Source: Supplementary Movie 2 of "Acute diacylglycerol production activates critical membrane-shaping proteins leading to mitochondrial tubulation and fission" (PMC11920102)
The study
The authors use rapamycin to bring an engineered bacterial enzyme (FKBP-BcPI-PLC3A) from the cytosol to an anchor (FRB) on the outer mitochondrial membrane (OMM) of living cultured cells. The enzyme converts the lipid phosphatidylinositol to diacylglycerol (DAG). They test how this change in lipid composition affects mitochondria and membrane-shaping proteins.

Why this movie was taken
To follow the mitochondria, a DAG probe and the dynamin-like GTPase Drp1 together in live COS-7 cells given rapamycin (100 nM). Two composites of the same field are side by side. Left: OMM-FRB (OMM marker) in magenta and NES-MmPKD C1a,b (a probe that binds DAG) in green. Right: OMM-FRB in green and mCherry-Drp1 in magenta, so the colour of OMM-FRB differs between panels. The enzyme itself is not shown. Confocal imaging; 170 frames, 0.93694 s apart, labelled 0–160 s with rapamycin, played at 5 frames/s. Scale bars 5 µm.

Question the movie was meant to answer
After rapamycin, do the shape of the mitochondria and the distribution of the DAG probe and Drp1 change, and if so, when and where?

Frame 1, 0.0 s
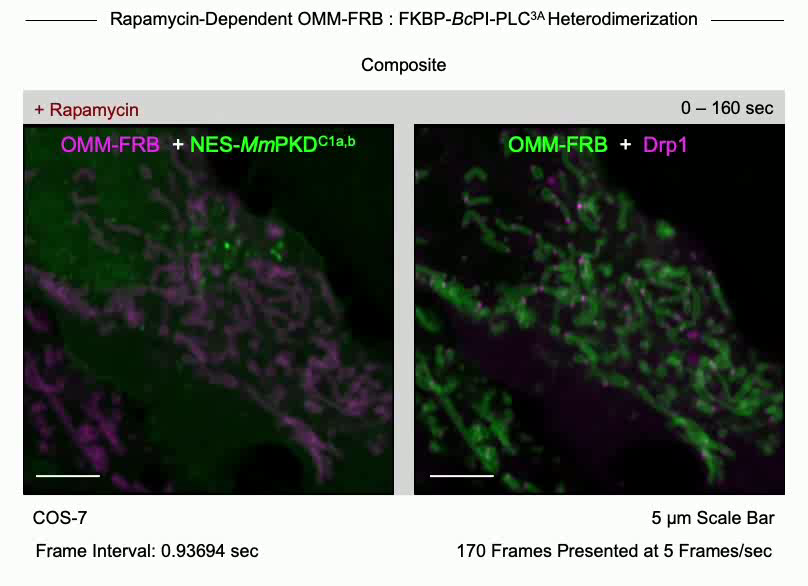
These COS-7 cells keep their mitochondria as a network of tubules whose shape depends on the balance between fusion and fission. From other work, Drp1 cycles between cytosol and outer membrane, where it assembles into rings or spirals that use GTP to constrict the tubule, often at ER contacts. The outer membrane also contains phosphatidylinositol, which is made in the ER. Rapamycin should bridge FKBP on the enzyme to FRB on this membrane, letting PI-PLC cut off the inositol phosphate headgroup and leave DAG, a small-headed, cone-shaped lipid that favours negative curvature. The experiment asks whether that swap alters mitochondrial shape and Drp1 behaviour.

The system is near baseline but probably already triggered: the authors' companion recording of this field says rapamycin went in about 3-5 s earlier and shows some enzyme on tubules at the cell's lower edge. OMM-FRB outlines mostly short to medium-length, often curved tubules, with some rounder profiles. Most DAG probe is diffuse. It is brightest in a rounded area that excludes Drp1 and is crossed by few mitochondria, probably the central cell's nucleus, and only faintly traces tubules, chiefly at the lower edge. Bright probe puncta cluster beside the nucleus, probably Golgi or endosomal membranes, where DAG normally occurs. Drp1 forms many small foci on or beside tubules, as expected of ordinary assemblies. In U2OS cells, only 2.5% of such puncta led to fission within 10 min (PMC4755738).

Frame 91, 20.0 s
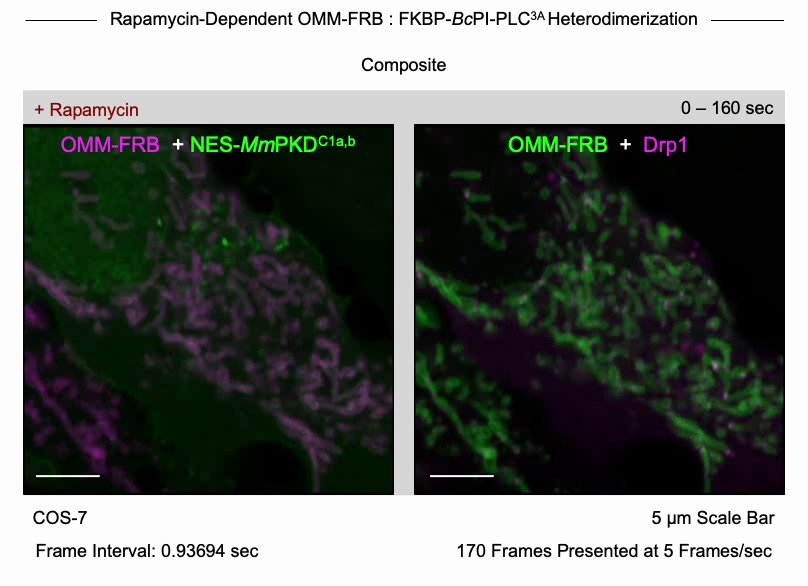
Drp1 is now coming off the mitochondria, before they change shape. Its bright foci stand out clearly until about 10 s, then fall to less than half their number by 20 s, while diffuse cytosolic Drp1 hardly changes and the tubules stay equally sharp. Bleaching or a focus shift therefore explains this poorly; many assemblies have probably disassembled or shrunk. A few bright foci persist on tubules. From other work, Drp1 assemblies turn over normally, but a loss this widespread within about 10 s suggests a response to the treatment, though no untreated cell is shown.

The DAG probe stays mostly diffuse, but faintly outlines some OMM-FRB tubules, most visibly at the central cell's lower edge and more weakly in its centre. That fits early, low-level DAG on the outer membrane. The companion recording of this field shows the enzyme building up on the same tubules by 20 s, most strongly along this edge, so enzyme recruitment is already under way. The Golgi- or endosome-like puncta stay in the same region and shift only slightly, as expected of moving carriers.

The mitochondria bend and shift but remain tubular, without general rounding or fragmentation.

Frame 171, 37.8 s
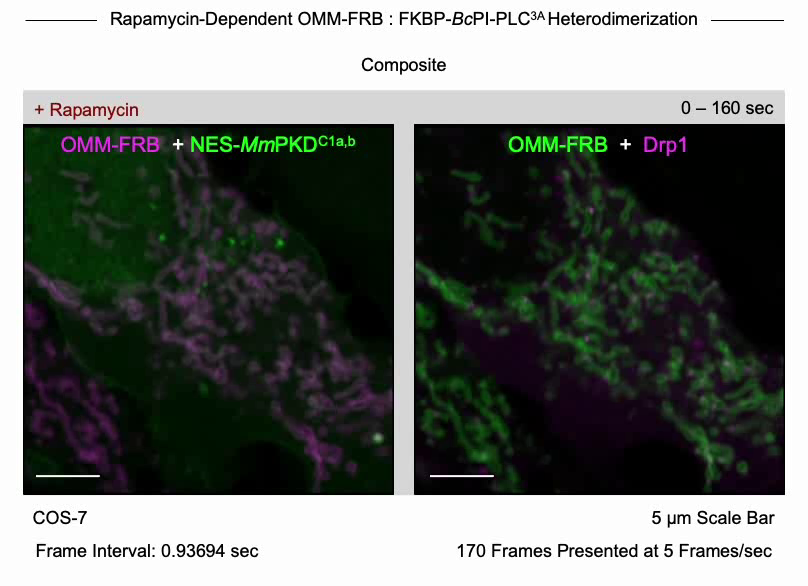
The outer membrane now seems to be gaining a little DAG broadly, and a great deal at one spot. In the central network the probe's contrast over OMM-FRB tubules roughly doubles between 0 and about 38 s, while it changes little in the lower-left neighbour. The coat is still faint against the diffuse probe. From other work, PI-PLC anchored to this membrane gives only a transient rise in DAG (PMC7054989). From about 36 s one bright focus also appears in the cell's outer region, far from the Golgi- or endosome-like puncta, where it overlaps OMM-FRB. It could be a DAG-rich mitochondrion or a vesicle beside one; persistence would favour the first.

The mitochondria have rearranged more clearly: gaps open between groups of tubules, and more short or rounded profiles lie along the edge of the network. Movement and tilting could explain this as well as early fragmentation, and no division can be followed at this scale. The authors' companion close-up does show a tubule parting at about 31 s, a few seconds after the Drp1 focus at that site faded. Drp1 foci here become fewer still, so the shape change follows a loss of Drp1 assemblies rather than a build-up, although the last foci may still cut.

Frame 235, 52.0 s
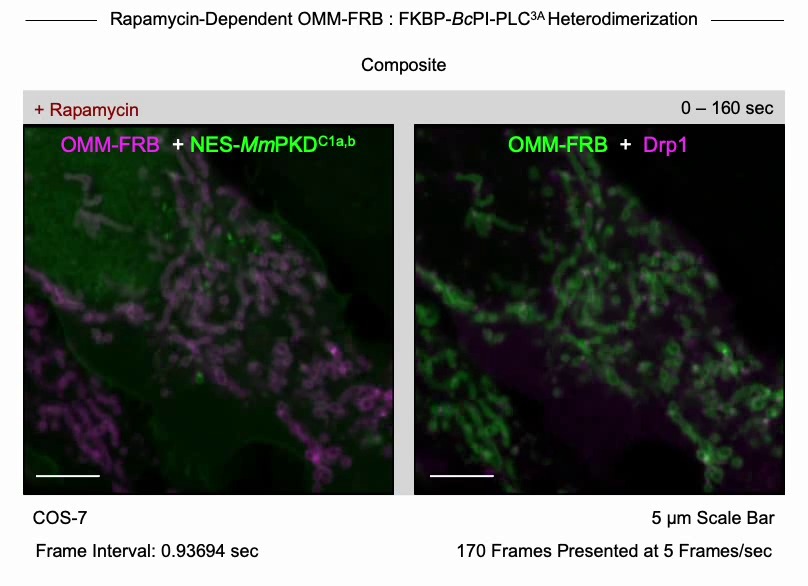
Mitochondrial shape is shifting further while the outer membrane holds only a faint, fairly general probe signal. The bright peripheral focus dims from about 45 s, yet a hazy patch of probe stays at the same place through 52 s. It has more likely drifted out of the focal plane than lost its DAG, so a DAG-rich mitochondrion fits at least as well as a vesicle. The faint coat over central tubules is still present, and most probe remains diffuse. The Golgi- or endosome-like puncta become smaller and more scattered, as moving carriers would.

Peripheral mitochondria now include more short, rounded and ring-like OMM-FRB profiles, while the central network keeps long, curved tubules. Small bright OMM-FRB spots appear at the periphery by about 50 s, probably where membranes overlap, fold or cluster. Rounding, curling or early fragmentation could give these shapes, but so could tilting. The change begins in the part of the cell where the companion recording shows most enzyme, which suggests, without proving, that the lipid reaction drives it. Drp1 foci are now well below their starting number and none gather on the newly rounded profiles, so the shape change still has no matching Drp1 accumulation.

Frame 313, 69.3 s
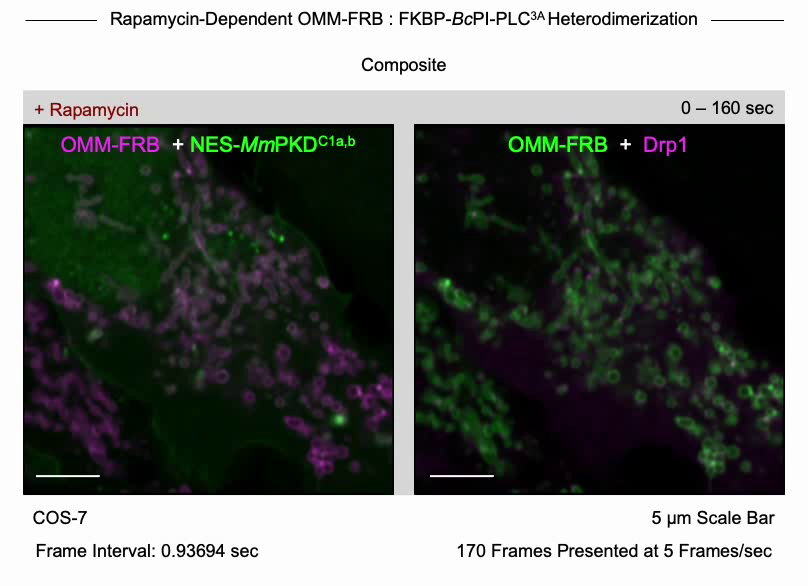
The mitochondria of the central cell are now fragmenting and rounding up, too widely for the tilt I left open at 52 s to be the main cause. OMM-FRB outlines more hollow rings first along the network's lower and outer edge. The central network is breaking into short pieces and small rings too, though several long curved tubules still cross it at 69 s. The rings are probably spherical mitochondria seen in section. The lower-left neighbour mostly keeps elongated tubules, arguing against a field-wide focus or light effect; the companion recording shows less than half as much enzyme on its mitochondria as on those at the central cell's lower edge.

Drp1 foci are now very sparse and do not gather on the new fragments. Most were lost before this fragmentation, so division may need only brief or small Drp1 assemblies, or rounding may come from altered membrane lipid; individual scissions are not resolved. A second bright DAG-probe focus appears among peripheral rings at about 66 s and strengthens. Fainter labelled bodies lie elsewhere, including one near the left cell border since about 60 s and the hazy peripheral patch. This could be local DAG build-up, but most rings carry little probe, so bright recruitment lags the shape change.

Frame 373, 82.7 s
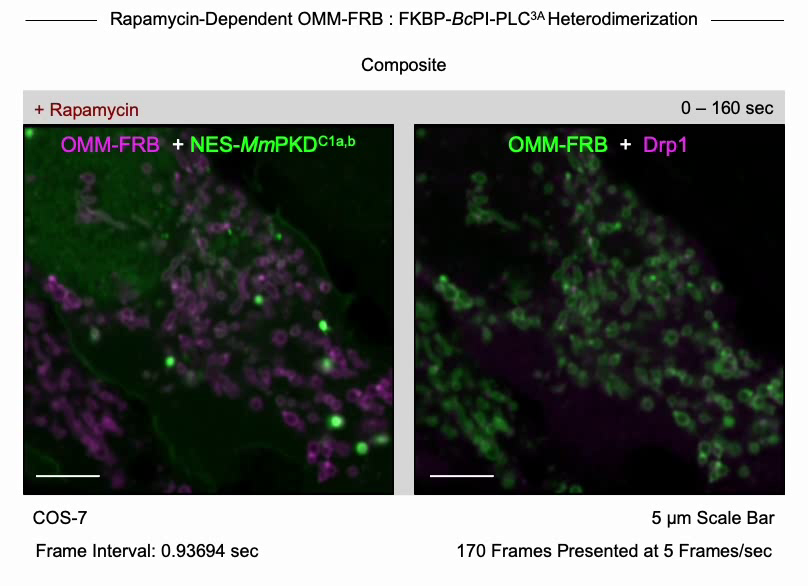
DAG now becomes strongly accessible to the probe on or beside a few mitochondria, one at a time, rather than across the whole outer membrane. The focus first seen at about 66 s persists, and others join it among the fragments: one near the cell edge by 74 s, one beside it by 76 s, two more within and below the network by 80 s, then another at the lower periphery by 82 s. Each brightens within seconds and stays. The hazy peripheral patch left by the 37.8 s focus also sharpens and brightens again from about 80 s, so it was probably an early labelled mitochondrion that had drifted out of focus. The bodies look filled and about mitochondrion-sized, so the probe may be reaching internal membranes through a damaged outer membrane, though compact DAG-rich deposits are possible. Most OMM-FRB rings lack bright probe.

Fragmentation nears completion in the central cell, where the tubules left at 69 s are now mostly rings and short pieces. The lower-left neighbour stays more tubular. Drp1 still shows no general gathering on fragments, and its steady diffuse signal means bleaching is unlikely to hide strong recruitment. The Golgi- or endosome-like probe puncta fade, perhaps as probe redistributes.

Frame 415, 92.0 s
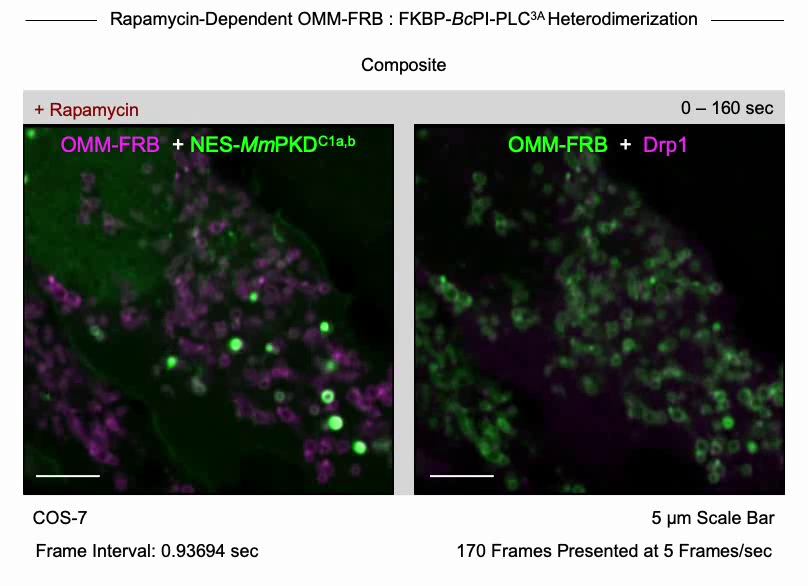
DAG exposure is proving switch-like, with individual mitochondria converting within seconds while their neighbours stay unlabelled. By about 89 s the probe appears on three more sites in the central cell. One, among peripheral fragments, is a clear ring with a hollow centre that matches an OMM-FRB ring and brightens strongly by 92 s. This corrects my emphasis on filled foci: at least here, the probe coats the rim of a spherical mitochondrion, consistent with DAG in the outer membrane. A filled body within the network brightens just as fast, with a smaller one beside it, and faint labelling starts on another ring. Such abruptness suggests a threshold, perhaps DAG accumulation or membrane rupture. Two brightly labelled bodies now also look filled with OMM-FRB, though probe bleed-through could cause that.

The remaining long tubule at the upper left breaks into short pieces and rings. Drp1 still does not visibly gather on any labelled mitochondrion, so neither late rounding nor DAG exposure coincides with its recruitment.

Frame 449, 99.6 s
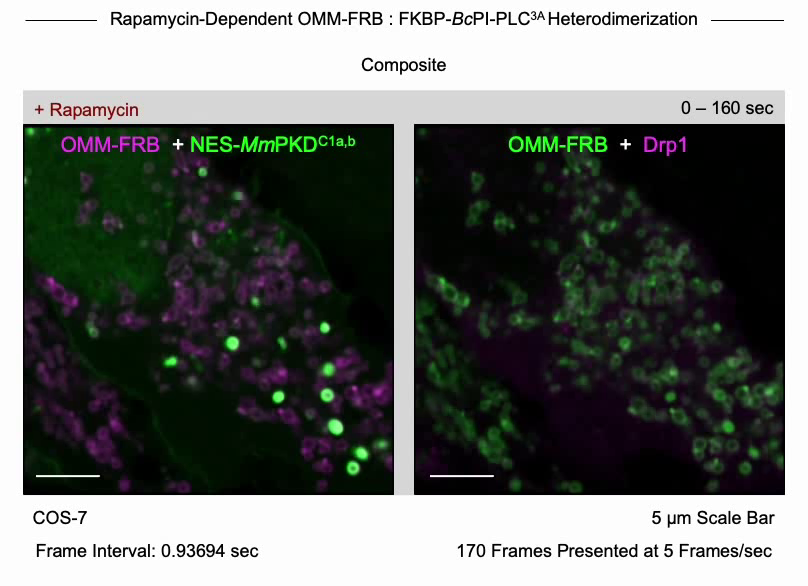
DAG exposure keeps spreading mitochondrion by mitochondrion, and one conversion now runs from ring to filled body. A fragment with a faint probe-coated rim at 92.0 s brightens and fills within about 2-4 s, and the hollow of the strong ring beside it narrows. So the rims and filled bodies I treated as alternatives may be stages of one process: DAG first holds probe on the outer membrane, then either probe enters through a ruptured membrane or the small lumen is simply masked by glare from the bright rim. Another ring at the lower cell edge goes from barely labelled at 94.4 s to strong by 99.6 s, still hollow. Two spots appear near the cell's upper end at 99.6 s; if they persist, conversion is no longer confined to the lower and outer fragments.

Most OMM-FRB rings remain unlabelled, and the more tubular lower-left neighbour shows no bright conversions. Drp1 gathers on none of the converting mitochondria, weakening any direct link between DAG exposure and Drp1 recruitment.

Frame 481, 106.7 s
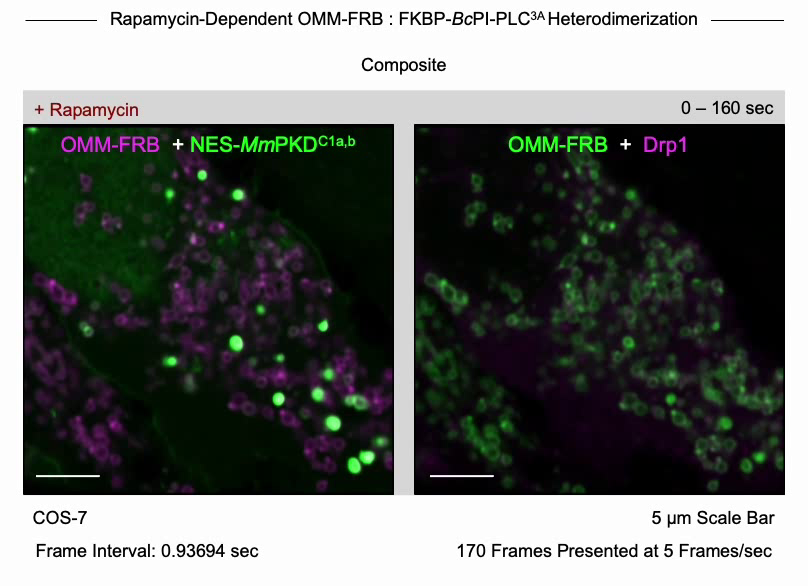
DAG exposure has now reached the upper end of the central cell, so conversion is no longer confined to its lower and outer fragments. Of the two spots I flagged there, both persist, and one goes from faint to intense within about 2 s; a third appears near them at about 103 s and strengthens. The ring-to-filled sequence also repeats: two strongly coated mitochondria with clear hollows at 99.6 s close them over roughly 4-7 s, with no obvious swelling. That fits probe entering through a breached outer membrane or a collapsing body, though glare or rotation out of section could also hide the lumen.

Rates differ between mitochondria. A ring among the lower fragments gains a faint rim from about 102 s and is still hollow at 106.7 s, and another near the left cell border stays weakly coated throughout. Each organelle may cross its own threshold, but probe supply may matter too: the central cell's cytosolic probe has fallen to about 60% of its starting level while the nuclear pool is unchanged, so the mitochondria are drawing probe from the cytosol and it is not simply bleaching. Most OMM-FRB rings remain unlabelled, and Drp1 stays diffuse or in weak foci, without gathering on converting mitochondria.

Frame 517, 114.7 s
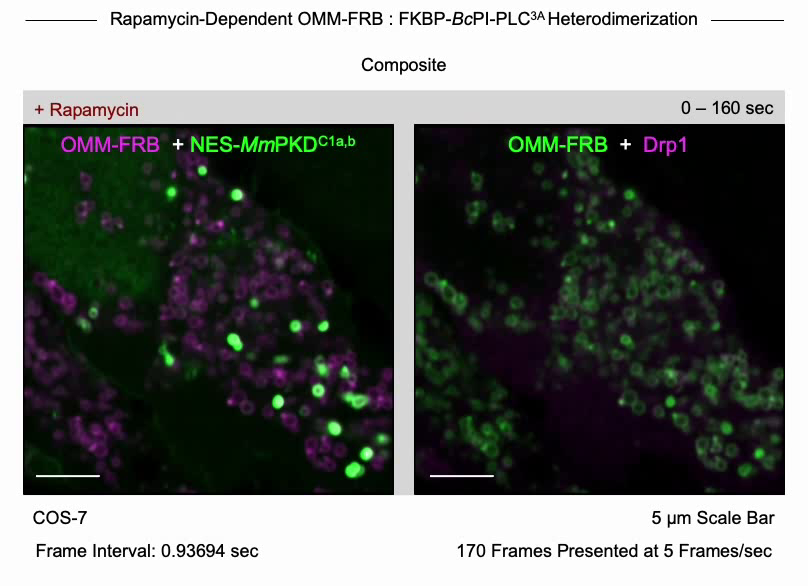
DAG-labelled bodies are now changing shape as well as increasing in number. The large filled body in the network becomes two-lobed by about 109 s and stays so. A labelled body at the left side of the central cell stretches and by 114.7 s carries a thin extension; OMM-FRB does not follow the extension, so this may be another DAG-rich membrane lying beside a mitochondrion. Cone-shaped DAG could make such membranes easier to bend or fuse, but two labelled bodies pressed together, or a pull from the cytoskeleton, could look the same.

Conversion also continues: a site near the right cell edge lights up between about 110.7 and 112 s, an irregular one appears among the lower-right fragments, and the hollow ring there gains a strong rim.

One lower filled body shows a clear hollow from about 112 s. This weakens my reading of ring-to-filled as a one-way sequence caused by rupture; rotation, or movement through the focal plane, can also close or open a hollow.

Most OMM-FRB rings remain unlabelled, and Drp1 still gathers on none of the converting or deforming mitochondria.

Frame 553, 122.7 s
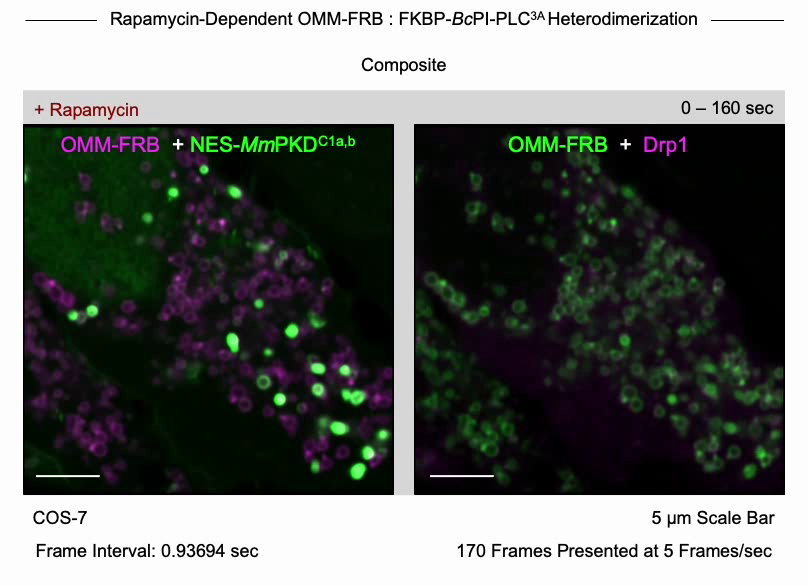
DAG exposure keeps advancing one mitochondrion at a time, including in organelles that had stalled. The weakly coated ring by the left cell border gains a bright labelled partner by 116 s, and a second body beside it brightens from about 120 s. Among the lower fragments, a rim appears on a new ring at about 118.7 s and is clear but still hollow by 122.7 s, while two nearby rings lose their hollows. Coating therefore again precedes filling, though rotation or glare could still hide a lumen. Another site lights up at the upper left after 120 s.

The stretching body at the left of the central cell unfolds into a thin, wavy strand by 116 s and vanishes by about 119 s. With no clear OMM-FRB along it, and the mitochondrion at its base left behind without bright probe, it was more likely a DAG-containing endosomal or ER tubule than a deforming mitochondrion, though that is a guess.

Most rings stay unlabelled, and Drp1 still does not gather on converting mitochondria. The lower-left neighbour now shows many rings too, so rounding without bright probe is not confined to the central cell.

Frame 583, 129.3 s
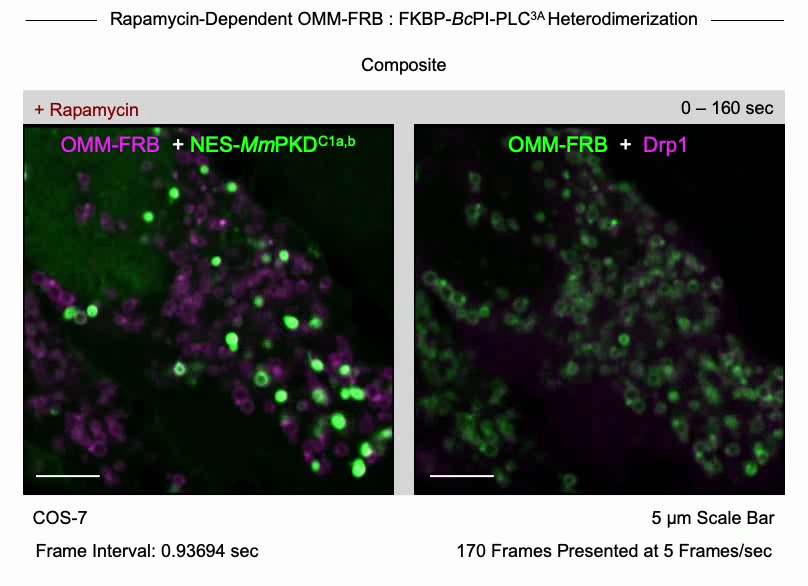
Mitochondria in the central cell keep crossing the DAG-exposure threshold independently. At its lower-left edge, an OMM-FRB ring with little probe at 123.8 s gains a coat from about 125 s and is bright but still hollow by 129.3 s. A ring near the upper right edge brightens and closes its hollow within about 4 s, and a compact site appears deeper in the network at about 126 s, strong a second later.

A lower ring already coated at 122.7 s stays hollow, so coating need not lead quickly to filling; this fits stable probe binding to outer-membrane DAG better than inevitable rupture. Another lower body opens into a weaker ring and becomes hazy by 126 s, qualifying my statement that labelled bodies stay bright; it probably tilted or left focus, though probe loss is possible. An elongated body nearby rounds up from about 126 s, so shape changes can reverse.

Most rings remain unlabelled, without visible Drp1 gathering on converting mitochondria.

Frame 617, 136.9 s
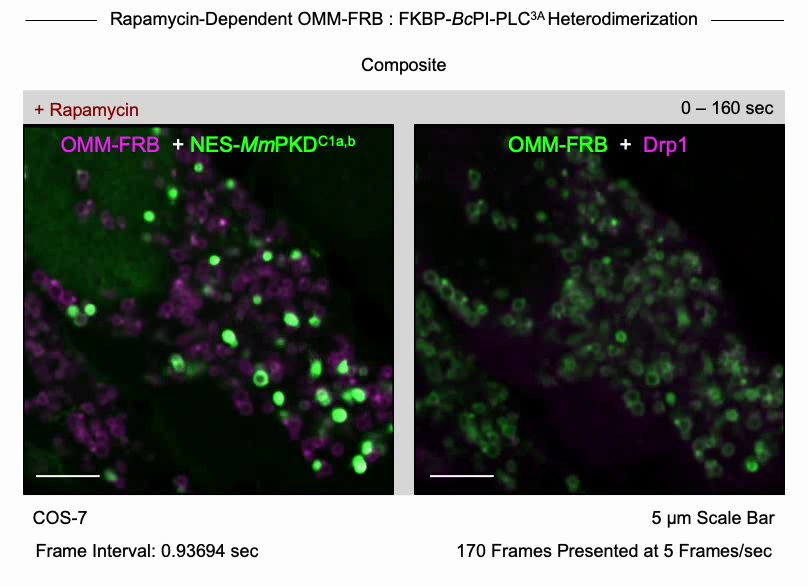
Mitochondria in the central cell continue to differ in how they respond after gaining a DAG coat. The lower ring that was already hollow at 129.3 s gathers more probe yet keeps its lumen, supporting stable binding to outer-membrane DAG without inevitable filling. The newly coated ring at the cell's lower-left edge stays a clean circle until about 135.6 s, then becomes an irregular, hazier patch by 136.9 s. It may have buckled or ruptured, though tilting out of section would look similar.

Labelled bodies also deform elsewhere: near the lower right, one becomes pointed and another elongates, perhaps as DAG makes their membranes more pliable or the cytoskeleton pulls on them. Near the upper-right edge, a bright body becomes extended and hazy, then a compact one lies just beyond it; movement or conversion of a neighbour could explain this.

Faint probe now overlaps a mitochondrion in the lower-left neighbour, possibly its first exposure. Most rings remain unlabelled, and Drp1 gathers visibly on none of these bodies.

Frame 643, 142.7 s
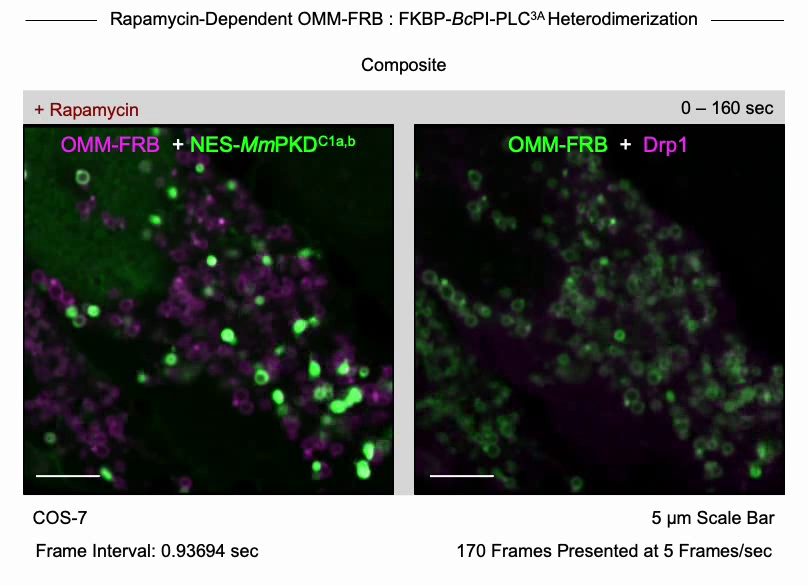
DAG exposure now extends more convincingly beyond the central cell. In the lower-left neighbour, the mitochondrion that carried only faint probe becomes bright and elongated by about 139 s, and a second faint body is visible by 142.7 s. At the upper left, an OMM-FRB ring gains a coat over several seconds and stays hollow, again placing DAG on the outer membrane. A small coated ring also appears near the right edge from about 139 s.

Labelled membranes meanwhile join and deform. Two lower-right bodies touch by about 139 s and form one lobed mass that persists, and several others taper or sprout short points. Cone-shaped DAG can promote adhesion and fusion, but without evidence of content mixing this may be clumping.

The hazy ring at the lower-left edge condenses into a compact spot by about 140 s, so collapse or tilting now looks likelier than dispersal after rupture; a separate focus sharpens just beyond it. Drp1 still gathers on none of these bodies.

